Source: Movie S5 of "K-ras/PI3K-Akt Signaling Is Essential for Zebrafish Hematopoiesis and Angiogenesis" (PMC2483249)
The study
The authors work with zebrafish embryos, using antisense morpholinos to lower the small GTPase K-ras, together with rescue mRNAs and pathway inhibitors, to test what K-ras signalling does in blood and blood vessel formation. Live embryos are inspected under the microscope for circulation, alongside staining and gene expression assays.

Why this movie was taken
It is the wild-type reference for the caudal artery and caudal vein, to be compared with a matching movie of a k-ras morpholino-injected embryo. The embryo is alive, 2 days post fertilization, without morpholino. It is a single colour transmitted-light view of the tail; no fluorescent marker or stain is described for this movie, so the colours are not reporters. The paper does not state the frame interval, playback speed or scale, and no clock or scale bar is visible in the two frames supplied. The caption does not give the orientation.

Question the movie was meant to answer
What does blood circulation look like in the caudal artery and caudal vein of a wild-type embryo at this age?

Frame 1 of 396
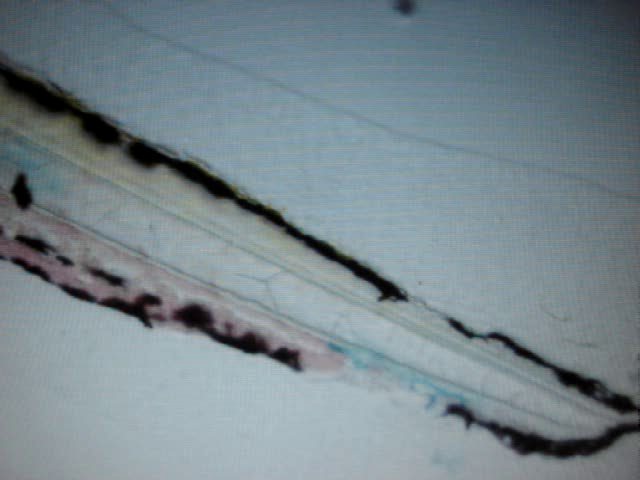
The tail of this 2-day-old wild-type embryo carries a simple vascular loop. The heart drives blood tailward through the caudal artery, just ventral to the notochord, and the blood turns near the tail end and returns headward through the caudal vein. At this age in zebrafish, the vein is still partly a plexus, and the tissue between the vessels is becoming a niche for blood stem cells. Steady flow therefore requires a beating heart, open endothelial tubes joined artery to vein, and enough red cells. The study asks whether K-ras signalling is needed to build this system, and this embryo, with normal K-ras, sets the standard.

Contrast here comes from natural absorption. Melanophores line the dorsal and ventral margins, which, with the notochord between its two long sheath lines, lets me infer the body axes. Beneath the notochord lies a lightly tinted band, probably the artery; a paler strip of tissue partly separates it from a more deeply haemoglobin-tinted ventral band, probably the vein and its plexus. The two appear to join at a rounded tip short of the tail end. The loop thus appears well supplied with red cells, but single cells are barely resolved in the large vessels. A single frame cannot show whether the blood is moving, or in which direction.

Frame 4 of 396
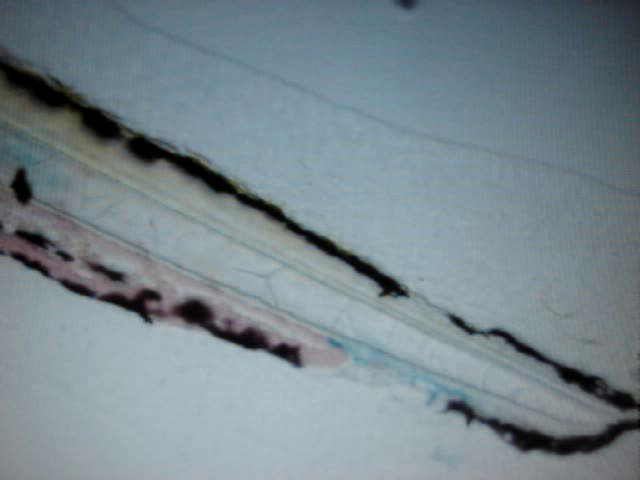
Red cells move one visible step through the tail vessels. A slender vessel crosses the notochord just headward of a three-way junction of fine lines, and the beaded grain in it, probably single red cells, advances dorsally. In a second slender vessel, farther headward, the grain advances ventrally. These are probably an arterial and a venous intersegmental vessel, the first carrying blood up from the caudal artery and the second draining it down toward the vein. Grain along the dorsal margin, where the dorsal longitudinal anastomotic vessel (DLAV) would join them, shifts slightly headward. One step is too little to read the fast, dense flow in the artery, and it gives only a hint of headward movement in the vein.

The caudal loop stays filled while this happens: calibre and the rounded tip of the blood column do not change, so the cells that leave are replaced. The whole tail also shifts slightly together with the specks outside it, which is not a muscle twitch and does not account for opposite movements in two neighbouring vessels.

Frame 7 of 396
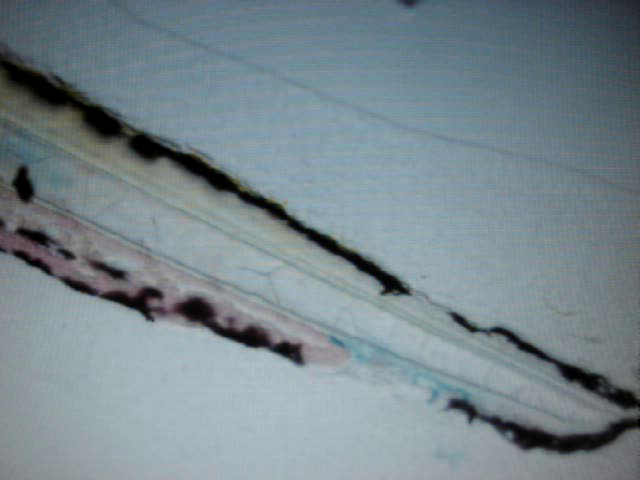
The blood shows no step in this very short interval: the grain in the artery, the vein and the intersegmental vessels keeps the same pattern, and the rounded tip holds its place. Even the faint beads in the intersegmental vessels stay put, and a vessel pulse would be just as invisible. The recorded view probably did not refresh between these frames, so the stillness says nothing about flow; a true arrest of the blood would have to last longer than this to be recognised.

The notochord stays rigid beside the vessels. Fine, branching lines between its sheath lines are probably the borders of large vacuolated cells, whose expansion raises pressure inside the sheath and stiffens the zebrafish axis (PMC8327291). These borders and the melanophores keep their arrangement, so the tail is not bending or contracting. That gives a still reference against which the movement of blood cells can be judged.

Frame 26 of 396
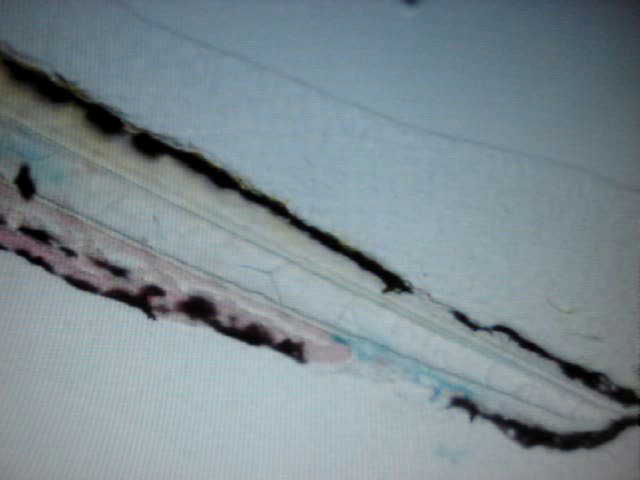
Blood circulates through the tail over this interval. Grain in the band under the notochord tends to move tailward, it passes round the turn, and in the ventral band it moves headward, as expected of a caudal artery emptying into a caudal vein. The two slender vessels over the notochord also carry cells: dorsally in the probable arterial intersegmental vessel near the tail, ventrally in the probable venous one farther headward, with slow headward flow along the back between them. Cells in the arterial intersegmental vessel nearly stop midway through the interval and then speed up again, which is probably one heartbeat pushing a pulse of pressure down the artery. The bands keep their width and the turn neither lengthens nor drains, so inflow and return match.

The fine branching lines in the notochord persist in the same arrangement and carry no moving cells, so they are tissue borders, which fits the vacuolated-cell reading. Blood still stops short of the tail end. The thin tissue beyond can probably get enough oxygen by diffusion through the skin, as is known for zebrafish at this age.

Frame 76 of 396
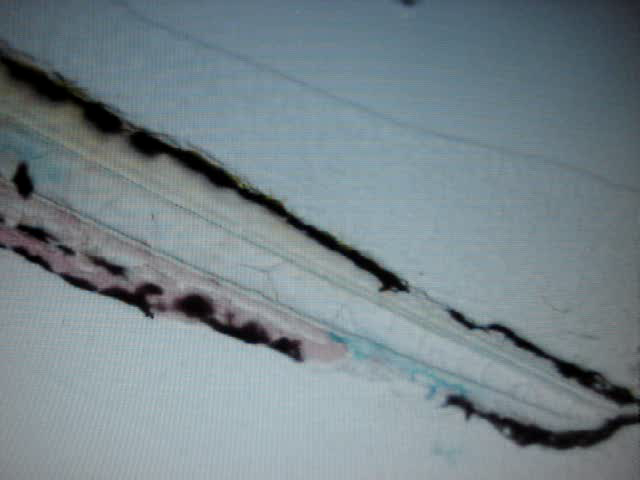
The heartbeat now shows in the tail's blood flow. Cells in the arterial intersegmental vessel surge dorsally about every 18 frames, near frames 40, 58 and 76, and almost stop in between, as expected of a small vessel fed directly by the pulsing artery. Over the same interval blood keeps moving tailward in the artery and headward in the vein, with the venous grain advancing more smoothly. A pale stretch with few red cells enters the dorsal end of the venous intersegmental vessel and slides ventrally to about its middle; such a plasma gap is easy to follow and confirms the direction of drainage. Both tinted bands stay filled and the turn ends at the same level, so the loop neither gains nor loses blood overall.

The melanophores hold their outlines, with no sign of gathering or spreading pigment, although pigment usually redistributes over minutes and this interval may last only seconds. The tail does not bend. The faint line dorsal to the tail is probably the free edge of the median fin fold, a thin double sheet of epidermis known to broaden the tail for swimming. If so, the specks between it and the body may lie on the fold.

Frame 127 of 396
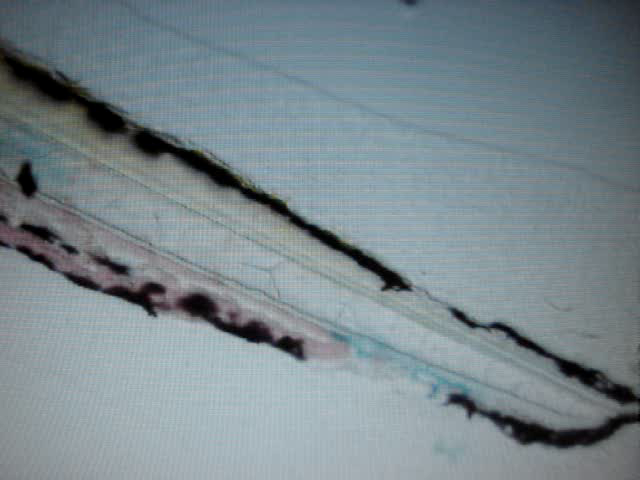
Blood completes small local circuits beside the main loop. The plasma gap in the venous intersegmental vessel reaches the ventral end and leaves, while another pale stretch drifts headward along the back in the probable DLAV, from the arterial vessel toward the venous one. Together these movements trace a path from artery, up, along the back and down toward the vein, which would supply the muscle and spinal cord. The arterial intersegmental vessel surges twice more before the end, near frames 94 and 110, and starts a third surge, keeping the rhythm of about one beat per 18 frames. In the main vessels blood still moves tailward in the artery and headward in the vein.

The ventral band stays more deeply tinted than the band under the notochord. That probably means more red cells lie in the light path through the wider vein and plexus, although pigment cells beside it may add to the absorption. The ventral melanophore line is interrupted just beyond the turn. In zebrafish, caudal fin primordium cells lie ventral to the notochord tip from about 36 hours and later fill a gap in this melanophore line (PMC1950712), so the blood probably turns back near tissue that will later build the fin skeleton.

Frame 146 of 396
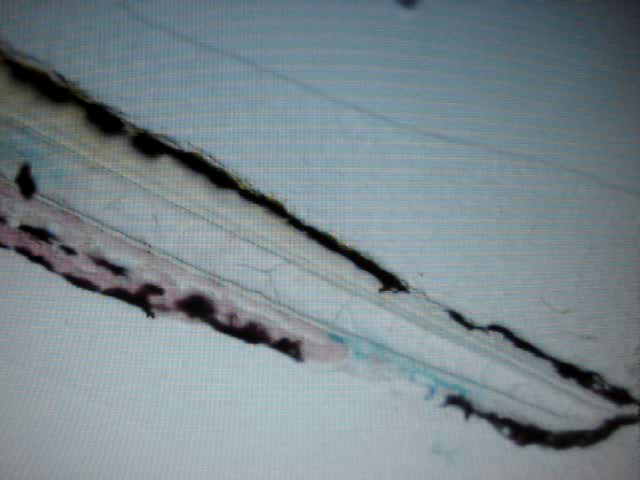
Venous return is smoother than arterial supply in this interval. Grain in the vein advances headward by nearly the same amount at each visible step, while cells in the arterial intersegmental vessel surge near frames 128 and 146 and nearly stop between. In zebrafish of this age pressure swings are known to be larger in the caudal artery than in the vein (PMC10721208), so the pulse is probably being damped before the blood reaches the vein. Blood moves tailward in the artery, though its dense, fast grain is harder to follow. The loop's outline does not change, and the whole tail shifts slightly as a rigid unit, without muscle contraction.

The patch just beyond the turn has a different tint from the blood, stays fixed and shows no flowing grain. It is probably light-scattering pigment cells or an optical effect rather than perfused vessel.

The fine lines across the notochord persist and carry no moving cells, whereas the perfused intersegmental vessels cross the notochord at other places. The lines are therefore not those vessels, which favours borders of vacuolated cells.

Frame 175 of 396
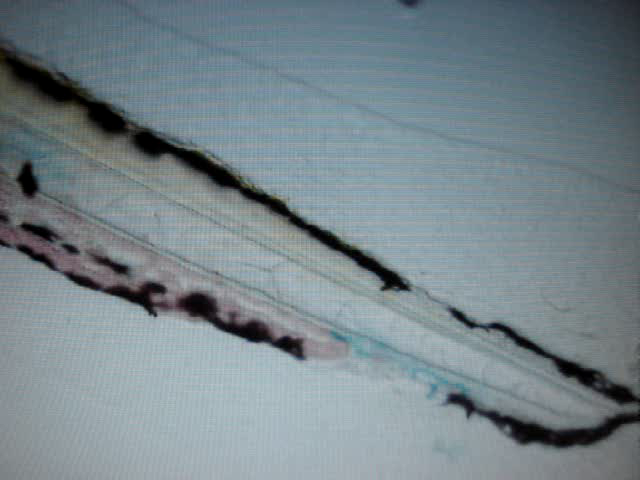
Circulation continues at a steady rate. Grain in the artery moves tailward and in the vein headward, and the probable venous intersegmental vessel still drains ventrally. The arterial intersegmental vessel surges again near frame 164, one beat after the last, and a pale plasma gap drifts headward along the back. Artery and vein keep their width and depth of tint, and the turn holds its place beside the last ventral melanophores, so inflow and return stay matched while the cells themselves are exchanged. The slight displacement is again shared by the whole tail, with no bend to suggest muscle contraction.

The fine lines in the notochord favour the vacuolated-cell reading. They curve, meet at a three-way junction and appear to stay between the sheath lines, like walls between tightly pressed, fluid-filled cells. A perfused intersegmental vessel instead continues past the sheath to the back, as the one just headward of this junction does.

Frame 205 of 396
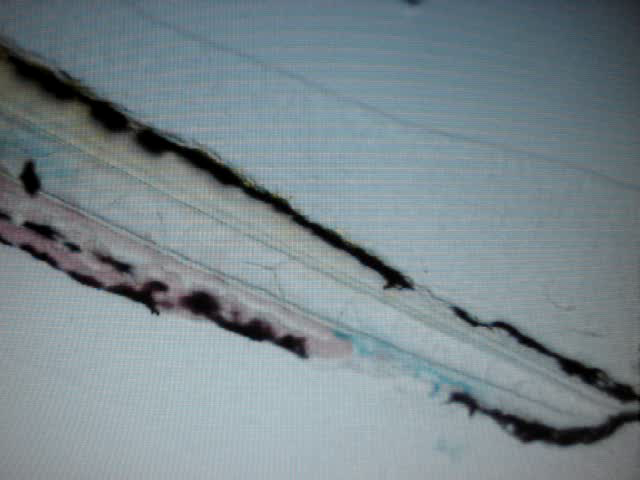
The vein and the small vessels keep carrying blood in the same directions: headward in the caudal vein, ventrally in the venous intersegmental vessel, and headward along the back, where a new pale gap enters and begins to drift. The arterial intersegmental vessel surges near frames 182 and 200, so the heart keeps its rhythm. The artery's grain is mainly tailward but too dense and fast to follow cell by cell. There is no visible net gain or loss of red cells: both tinted bands keep their width and the turn stays beside the same ventral melanophores while the whole tail shifts slightly as one piece.

The notochord gives slightly stronger support for vacuolated cells. The three-way junction is clearer now, with one arm rising toward the dorsal sheath line and another curving toward the ventral one. Pressed, fluid-filled cells would meet in this way. The junction keeps its shape, so the greater clarity is probably a matter of focus or ripple, not of cells rearranging.

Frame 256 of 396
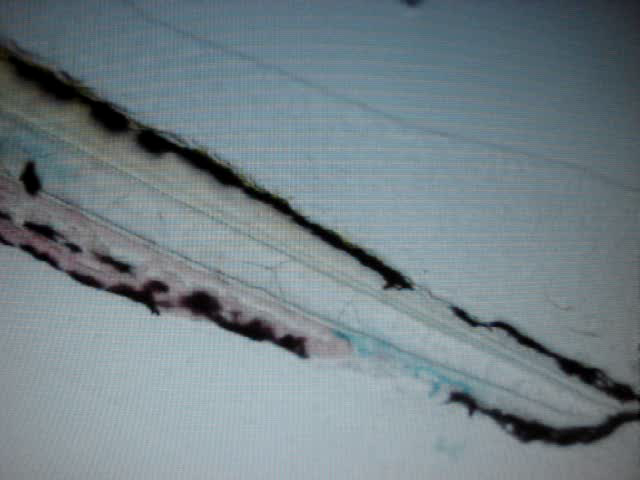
Red cells pass round the turn and enter the vein in this interval. Grain in the rounded tip moves on into the ventral band and then headward, so artery and vein are joined by an open channel and the tip is not a dead end. Two pale plasma gaps slide ventrally through the venous intersegmental vessel, another drifts headward along the back, and the arterial intersegmental vessel surges near frames 217, 235 and 253. The bands hold their calibre, with no draining or pooling. Followable grain moves at least three times as far per beat in the artery as in the vein. This is a lower limit for the artery, because peak arterial speeds at this age can exceed 1.5 mm per second (PMC9251365) and cells that fast would leave their neighbours' places between visible steps.

A second set of faint, converging lines lies within the notochord near the turn, tailward of the three-way junction. A repeated pattern of borders confined by the sheath adds modest support for a row of large vacuolated cells.

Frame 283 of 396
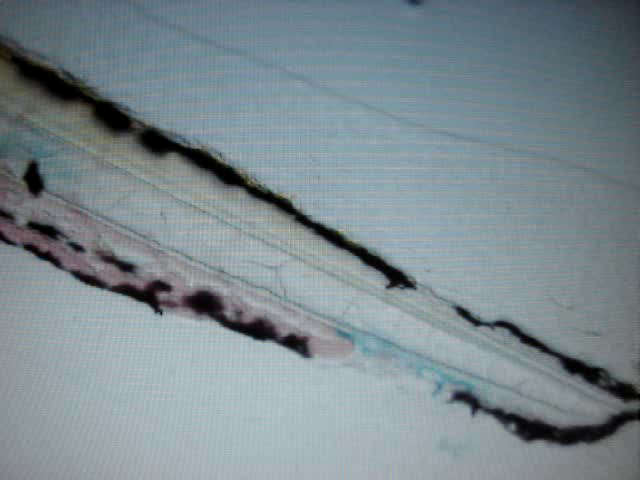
Blood keeps flowing through the whole loop, and the turn shows it directly: its fine grain moves on from the arterial side into the vein instead of settling into dense clumps and clear gaps, as stalled red cells often do. Grain moves tailward in the artery and headward in the vein, and a broad plasma gap travels ventrally through most of the upper half of the venous intersegmental vessel. The arterial intersegmental vessel surges near frame 271. Both tinted bands hold their width and the turn stays beside the last ventral melanophores while the whole tail drifts slightly as one piece.

The turn extends past the melanophores, so its tint is less confused with pigment. It is paler than the ventral band headward of it, which suggests that melanophores beside that band deepen its apparent tint. The depth of tint there is therefore an imperfect measure of how many red cells the vein holds.

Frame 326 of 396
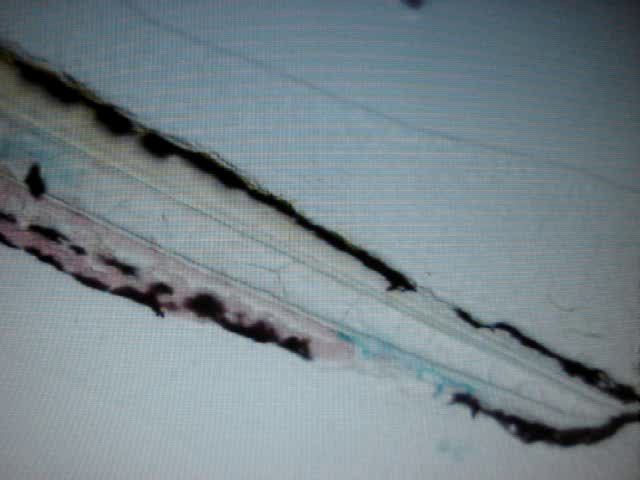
Circulation stays balanced. The plasma gap in the venous intersegmental vessel reaches its ventral end, a long pale gap moves headward along the back, and blood runs tailward in the artery and headward in the vein. The arterial intersegmental vessel surges near frames 289 and 310 and is accelerating again at the end, still at about one beat per 18 frames. Both bands keep their width and the turn still ends just past the last ventral melanophores.

The tip of the turn looks slightly paler at the end. Its tint fluctuates weakly with the same period as the surges, so a brief change in how many red cells fill the tip during each beat may explain this. The notochord cell borders also soften a little, however, so focus may contribute, and there is no lasting narrowing.

The tail muscle has shown no contraction. Zebrafish of this age have largely outgrown spontaneous coiling and move mainly in bursts, often when touched, so an undisturbed embryo could lie this still. It may also be anaesthetised, which the background does not say. The pulsing blood shows that the heart is beating all the same.

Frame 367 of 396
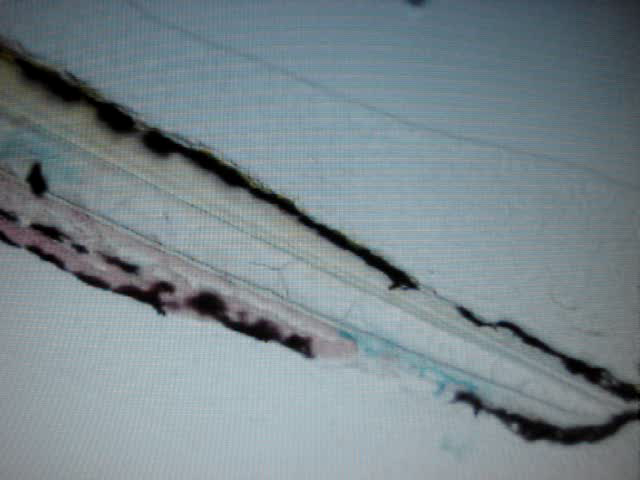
The tail's circulation repeats the same cycle. The arterial intersegmental vessel surges near frames 328, 346 and 362, and each surge is followed by near standstill. A new plasma gap runs the length of the venous intersegmental vessel from back to belly, grain passes round the turn, and the vein carries it headward. The caudal loop stays filled, with the same band widths and the turn still just past the last ventral melanophores. The tip of the turn is evenly tinted again. That is compatible with a beat-linked change in red cell filling, although the notochord borders have also sharpened slightly, so this single recovery cannot separate the two.

The differently tinted patch beyond the turn keeps a ragged, branched outline, and a fainter, separate patch lies ventral to the body, probably on the fin fold. Fixed, branched shapes favour pigment cells, perhaps immature ones, over the optical effect I offered as an alternative. Such cells descend from neural crest and are known to migrate into the tail, although this unlabelled view cannot identify their type.

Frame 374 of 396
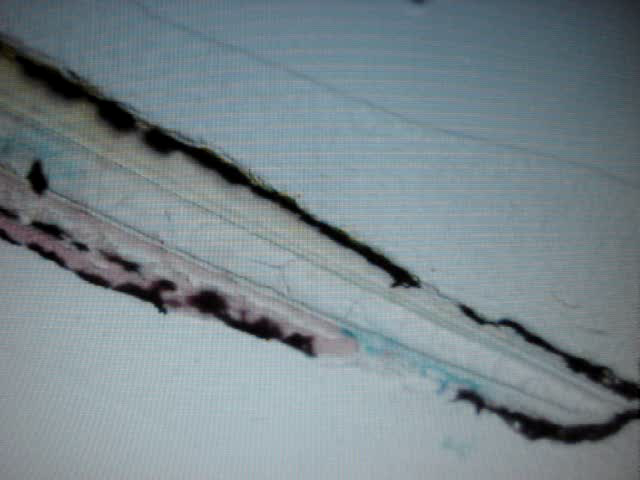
Blood keeps moving through this short interval, which falls in the slow part of a beat. Cells in the arterial intersegmental vessel creep dorsally after their last surge, while those in the venous intersegmental vessel continue ventrally and a plasma gap along the back continues headward. Grain in the vein also moves headward and in the artery probably tailward. The slower phase is not a stop of the whole circulation, probably because stretched vessel walls and downstream pressure keep blood moving between beats. Both tinted bands keep their width, and the turn stays filled beside the last ventral melanophores.

A patch with the same tint as the one beyond the turn lies farther headward, over the notochord. Because the two patches lie far apart and one is away from the blood-filled bands, they are more likely scattered pigment cells on the flank and tail than a feature of the vessel turn, although their type remains unknown.

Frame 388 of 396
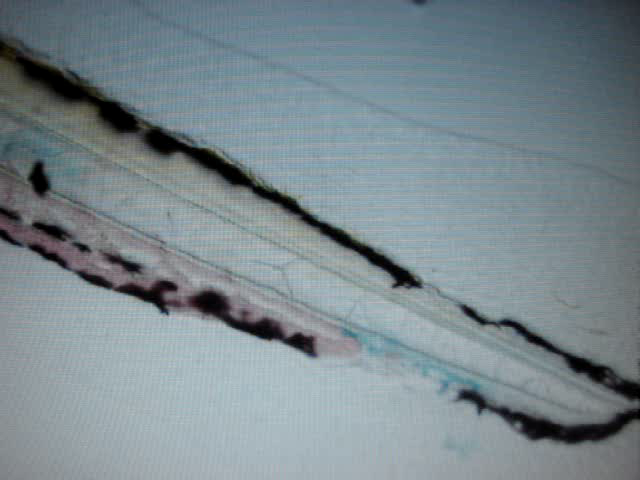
Another heartbeat passes through the tail. The arterial intersegmental vessel surges near frame 380, the venous one drains ventrally somewhat faster than before, and the vein keeps carrying grain headward; the artery's own grain is too fast and dense to follow here. Both bands stay filled and the turn is fixed just past the last ventral melanophores, while the tail moves slightly as one piece. Constant filling on its own would be weak evidence for balanced flow over so short a time, but here the cells are seen to be exchanged.

Headward of the turn, the probable vein lies between two rows of melanophores, and the gap between these cells is still more deeply tinted than the artery. The vein and its plexus therefore probably hold more red cells in the light path there, although blurred pigment may contribute. As a wild-type reference, these moments show blood that circulates with each beat, in vessels that stay filled.

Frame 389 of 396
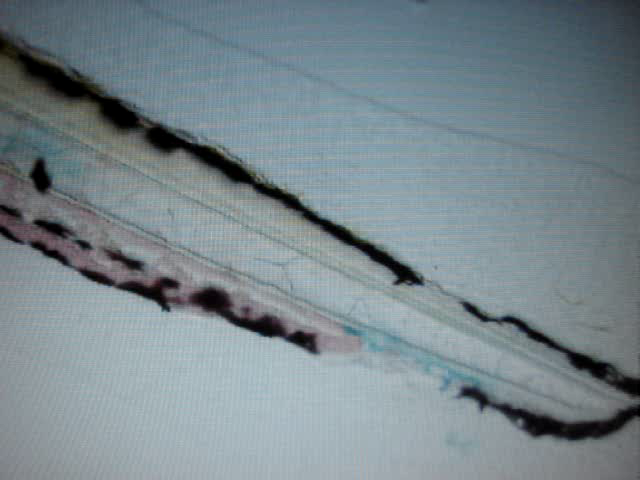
Red cells advance visibly within this single-frame step. The grain jumps dorsally in the arterial intersegmental vessel, ventrally in the venous one, tailward in the artery and headward in the vein, all at once and by about the usual amounts. The same step moves blood farthest in the artery, so arterial cells run faster than those in the vein. This one step therefore captures the whole circuit, although dense artery grain is matched less surely than the beads in the small vessels. Both bands stay filled and the turn stays just past the last ventral melanophores; the tip's outline and tint differ too little to call a pulse.

The tail, fin-fold line and notochord borders shift together within this step, probably at least partly from jitter of the camera or preparation, not muscle activity. The cells' opposite movements in neighbouring vessels are additional to that shared shift.

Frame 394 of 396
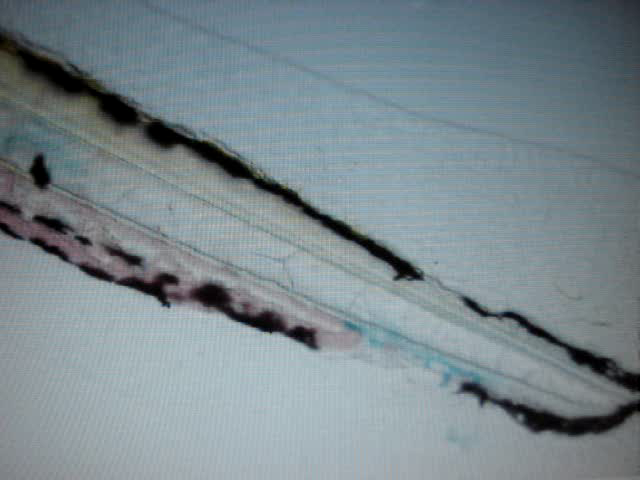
Blood takes one further step: cells creep dorsally in the arterial intersegmental vessel, which is between surges, and move ventrally in the venous one, while blood along the back and in the vein moves headward. Both tinted bands hold their width, the turn still reaches just past the last ventral melanophores, and its tip keeps the same tint. The tail, notochord borders and fin-fold line again shift together, which supports jitter over muscle activity.

As a reference for the k-ras morphant, this wild-type embryo has red cells in artery and vein, up to a well-defined turn, and also in at least two intersegmental vessels and the vessel along the back. A morphant with a paler or shorter blood column, or empty intersegmental vessels, would differ visibly, but that alone could not separate too few red cells from poorly formed vessels or a weak heart. The pulse and the direction of flow give separate checks on the heart and on the connections.

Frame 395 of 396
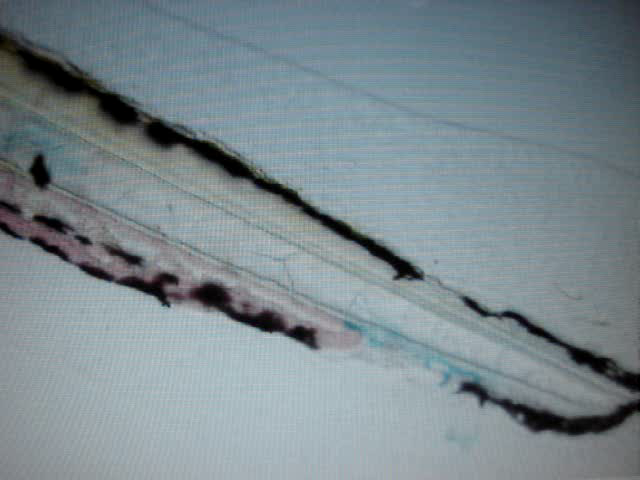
The blood shows no step between these two neighbouring frames: the grain in every vessel keeps the same pattern, both bands keep their width and the turn still ends just past the last ventral melanophores. The recorded view probably did not refresh here, so this is not a pause in circulation, and flowing and standing blood would look the same over this one frame.

The tint in artery and vein is most likely haemoglobin in red cells. Its fine beads match cells moving in single file in the intersegmental vessels, although single cells remain hard to separate in the dense blood of the artery and vein. The tint reaching the turn in both bands fits two vessels that join and are open.

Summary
In the tail of this 2-day-old wild-type zebrafish, blood circulates through the whole movie. Once the slight shared shift of the tail is discounted, red-cell grain runs tailward through the caudal artery under the notochord, round a turn just past the last melanophores of the nearer ventral row, and headward through the deeper-tinted caudal vein and plexus. A smaller circuit runs beside it: up a probable arterial intersegmental vessel near the tail, headward along the back in the probable DLAV, and down a probable venous intersegmental vessel. Pale plasma gaps can be followed along the last two. Cells in the arterial intersegmental vessel surge about every 18 frames, 22 times in all, and almost stop between surges, which is probably the heartbeat; the vein flows more smoothly. Both bands keep their width, and the loop neither drains nor pools, so inflow and return balance. The tint at the tip of the turn fluctuates weakly with the same period. The notochord cell borders carry no blood, and the tail shows no muscle contraction. The frame interval is not given, so real times and speeds are unknown.

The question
Yes, for route, direction, rhythm and relative speed. Wild-type circulation here is a filled, continuously moving loop: tailward in the artery, round the turn (frames 205 to 256), headward in the vein, with at least two intersegmental vessels perfused (plasma gaps at frames 55 to 100, 205 to 245, 256 to 305 and 326 to 361). Followable grain moves about half the notochord's depth per beat in the vein and at least three times that in the artery. The arterial figure is a lower limit, because the recorded view seems to refresh only about four times per beat and faster cells would be missed. For the same reason some neighbouring frames show a step (388 to 389) and others none (394 to 395). The wild-type Movie S3 appears to show the same tail at higher magnification, with the same directions in the artery, vein and both intersegmental vessels and the same 18-frame surge. Absolute speed, red-cell number and heart rate cannot be read from this movie alone.

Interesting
1. One intersegmental vessel already drains ventrally while its neighbour fills dorsally, so the first has probably been remodelled into a vein. In zebrafish, primary intersegmental vessels all start as arterial and some become venous when a sprout from the vein connects (PMC6737902). Confidence: high for the directions, moderate for vessel identity, because the ventral connections are not resolved. Test: gata1:DsRed red cells with kdrl:GFP vessels and a venous marker, in wild-type and k-ras morphants.

2. The pulse is strong in the arterial intersegmental vessel but weak in the vein, which is also slower and more deeply tinted. The turn and plexus may damp the pulse, and a wider vein would hold more red cells in the light path, although nearby melanophores may contribute to the tint. Confidence: high for the difference, low for the cause. Test: high-speed imaging along artery, turn and vein in embryos with melanin suppressed.

3. The blood turns back beside a gap in the ventral melanophore row. Caudal fin primordium cells are known to occupy such a gap (PMC1950712), and this tissue might help set where artery joins vein. Confidence: high for the position, low for any causal link. Test: image vessels alongside a fin-mesenchyme marker over time, then ablate the primordium and see whether the turn moves.

